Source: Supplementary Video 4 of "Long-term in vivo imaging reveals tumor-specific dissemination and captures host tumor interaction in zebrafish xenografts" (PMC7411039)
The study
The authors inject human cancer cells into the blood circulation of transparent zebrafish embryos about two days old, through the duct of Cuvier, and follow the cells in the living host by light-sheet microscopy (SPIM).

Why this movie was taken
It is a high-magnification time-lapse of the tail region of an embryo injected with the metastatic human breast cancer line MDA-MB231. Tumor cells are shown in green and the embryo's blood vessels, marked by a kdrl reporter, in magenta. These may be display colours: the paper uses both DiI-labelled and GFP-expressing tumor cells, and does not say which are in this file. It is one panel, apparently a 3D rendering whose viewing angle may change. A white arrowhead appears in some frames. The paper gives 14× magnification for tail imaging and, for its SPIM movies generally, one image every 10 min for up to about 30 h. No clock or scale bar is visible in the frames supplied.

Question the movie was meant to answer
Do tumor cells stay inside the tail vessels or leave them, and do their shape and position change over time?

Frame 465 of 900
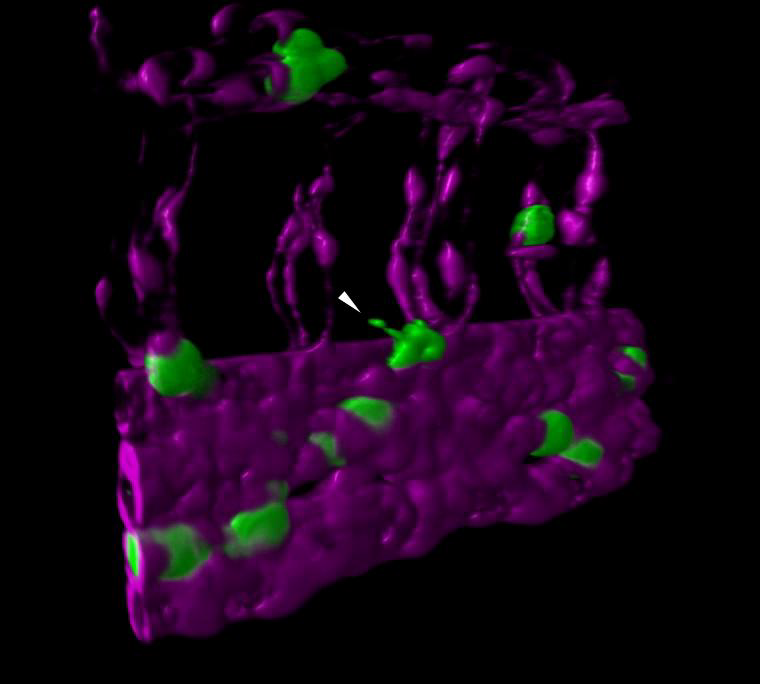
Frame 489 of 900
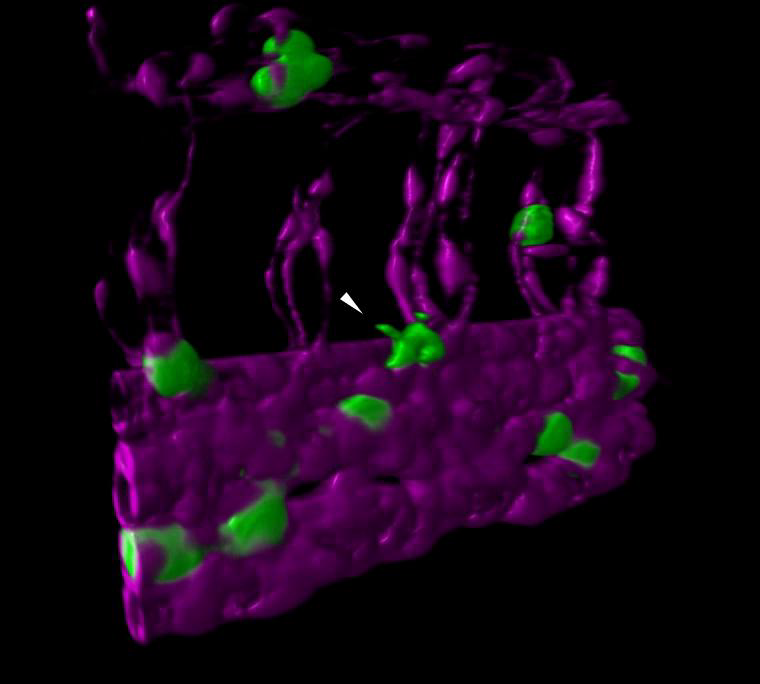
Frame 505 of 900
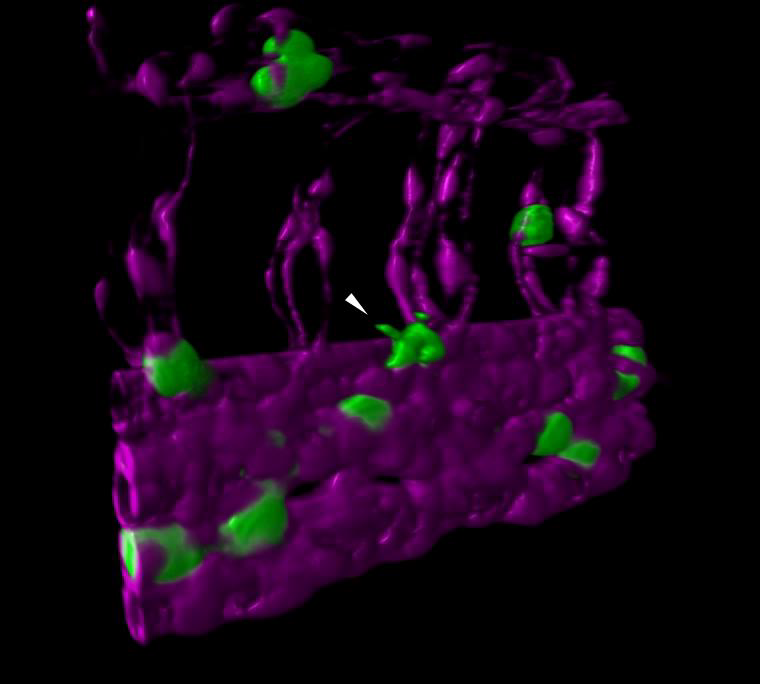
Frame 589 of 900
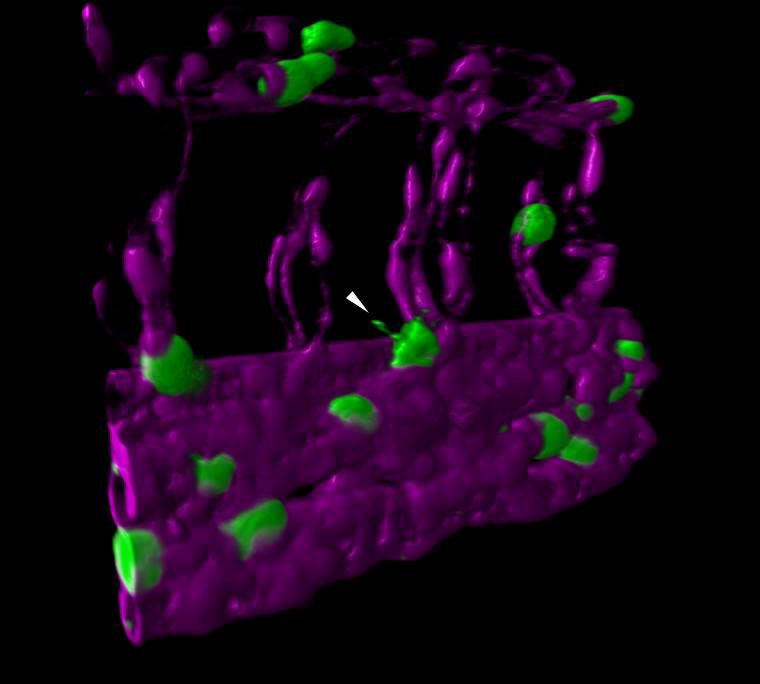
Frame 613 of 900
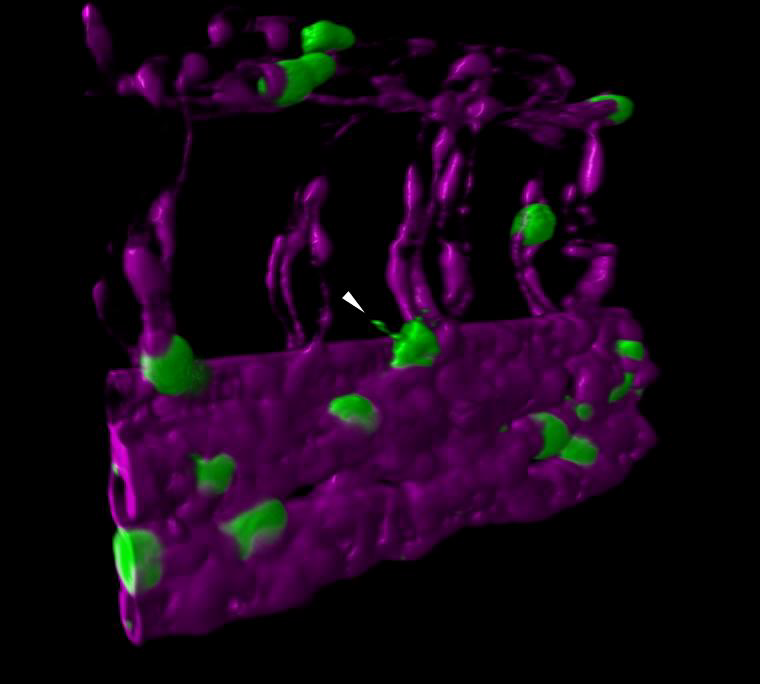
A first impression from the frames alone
One anchored tumor cell reuses the same two probing sites for many images without its body leaving. Seen: a thin process reaches headward into space without kdrl signal, longest near frame 465. It thins to beads, reconnects as a continuous stalk by 789, and folds to a short finger by 865. A second site at the vessel foot grows and shrinks over the same period, and the body stays in place. Established: tumor cells can extend protrusions through endothelium before the body follows. Inference: repeated use of fixed sites suggests persistent weak points, such as junctions or gaps, or local cortical polarity, rather than random blebbing. The large retraction at 865 may be an abandoned exit attempt. A weakly labelled vessel around the process remains possible.

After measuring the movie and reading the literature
Lodged tumor cell keeps one long arm
One breast cancer cell lodged where a side vessel leaves the main tail artery keeps a long arm pointing the same way in 13 of 14 late images while its body stays, but nothing here shows that the arm crosses the vessel wall, and protruding and retracting is already published for this cell line.

What the claim needs most cannot be tested here: there are no optical sections, lumen dye, junction marker or actin reporter. Whether the arm crosses the vessel wall, and why it stays where it is, are therefore open. All that follows concerns one cell in one movie.

The arrowed tumor cell sits where an intersegmental vessel leaves the tail artery. The movie is slow-played: 61 distinct images, 14 of them in the stretch named. In 13 of those 14 the cell keeps a long headward arm at 152±3°, longest at frame 465; in the last image it is short. Five neighbouring cells reach comparably far in at most 3 of 14 images. The beads are nearly all bridged by faint signal (13 of 14), so a thin neck lost in rendering is likelier than fragments. One short final image is no evidence of an abandoned exit.

The arm existed from frame 149, and a stub at a similar angle remains between the two long episodes. A stub that re-extends is enough to explain 're-use'.

One control went against the fixed-site idea. The clustering of protrusion directions, far beyond random rotation, is just as strong in all five neighbours without a long arm. It mostly says that lodged cells keep their outline. One measurement goes the other way: the base of the arm stays within about 2 px of the same vessel position between episodes while the body core shifts about 6.6 px. That suggests rooting to the vessel, in a single cell and a 2D projection.

The foot site is a poor candidate for an exit. It lies in a vessel root that whole tumor cells occupy at other times, with green flecks from the first image, and it does not vary with the arm. A branch or debris in the lumen is the simplest reading (inference).

The arm lies above the rendered aorta without magenta round it, but a neighbouring vessel also drops to near zero. The authors' text says tissue and their legend says lumen, and in Movie 3 an aortic cell has a headward tail inside the lumen.

The authors show this cell as the start of extravasation, with stills in Fig 5a. In chick, 58% of protrusion-forming MDA-MB-231 cells arrested in vessels retract their protrusions. This is an ordinary new case of that known behaviour; only the possible rooting of the arm at one vessel position goes further, and it needs more cells.

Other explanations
1. Endothelial weak point reused as an exit, about 10-15%. For: base fixed to the vessel, arm over unlabelled space. Against: no junction marker; site never clearly vacated; another protrusion direction lies in a patent vessel.
2. Arm inside a poorly rendered lumen or vessel, about 30-35% (can co-exist with the best reading). For: a neighbouring vessel drops to 0-8 grey levels in places; the legend says 'surrounding lumen'; Movie 3 shows a luminal tail. Against: the arm projects up to about 20 px above the rendered aorta, with no trace of a vessel round it in #46-60.
3. General persistence of any lodged cell's outline: explains the directional clustering fully (5 of 5 neighbours), but not the arm's length.
4. Unattached fragment, about 5%. For: #47, weak #50 and #53. Against: neck in 13 of 14. Some foot flecks are probably passing material.
5. Abandoned exit at 865: one image, the last; not supported.
6. Rendering or viewpoint artefact, under 5%: local displacement at most about 4 px; other cells in the same rendering lack the arm.
7. Host cell or macrophage contact: not testable, no such label in this movie.

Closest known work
PMC6756237 (opened, passages) is nearest: MDA-MB-231 cells arrested in chick membrane vessels send protrusions through the endothelium, and 58.3±7.8% of protrusion-forming cells retract them. Same: cell line, arrest, extension and retraction in vivo. Differs: chick, Tks5 marker; re-use of one place is not discussed in the passages read. Left as new: only one cell in zebrafish whose arm base stays at one vessel position over two long episodes.
PMC4277486 (opened, passages): HeLa extravasation in zebrafish; no repeated protrusion at one site in the passages read.
PMC13529746 (opened, one passage): VE-cadherin reporter zebrafish, vessel disruption in extravasation; the kind of marker needed here.
PMC8331046 (abstract only): MDA-MB-231 filopodia and entry into endothelial networks in vitro.
PMC5413977 (abstract only): LPP at tips of extravasating breast cancer cells.
PMC7411039: source paper.

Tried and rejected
Frames as samples: 900 frames are 61 images. Directional clustering as evidence of special sites: rejected, 5 of 5 neighbours cluster as strongly (2.6-3.6-fold against 3.2). Compactness as evidence: weak; mean solidity is 0.79 against 0.86-0.91 in four neighbours, but ranges overlap (arrowed 0.68-0.87, one neighbour down to 0.74), and neighbours are partly veiled by the vessel. Head/foot alternation: none found, n=14, weak test. Fragment: neck in 13 of 14. First crop missed the arm. Late 'patch' red values in a check are the arrowhead. Images with other cells in the window were left out of the summaries. Movie 3 screened by eye only. Earlier draft errors corrected: foot-direction peaks are 19, not 18; time between episodes is 1.6-2.3 h.

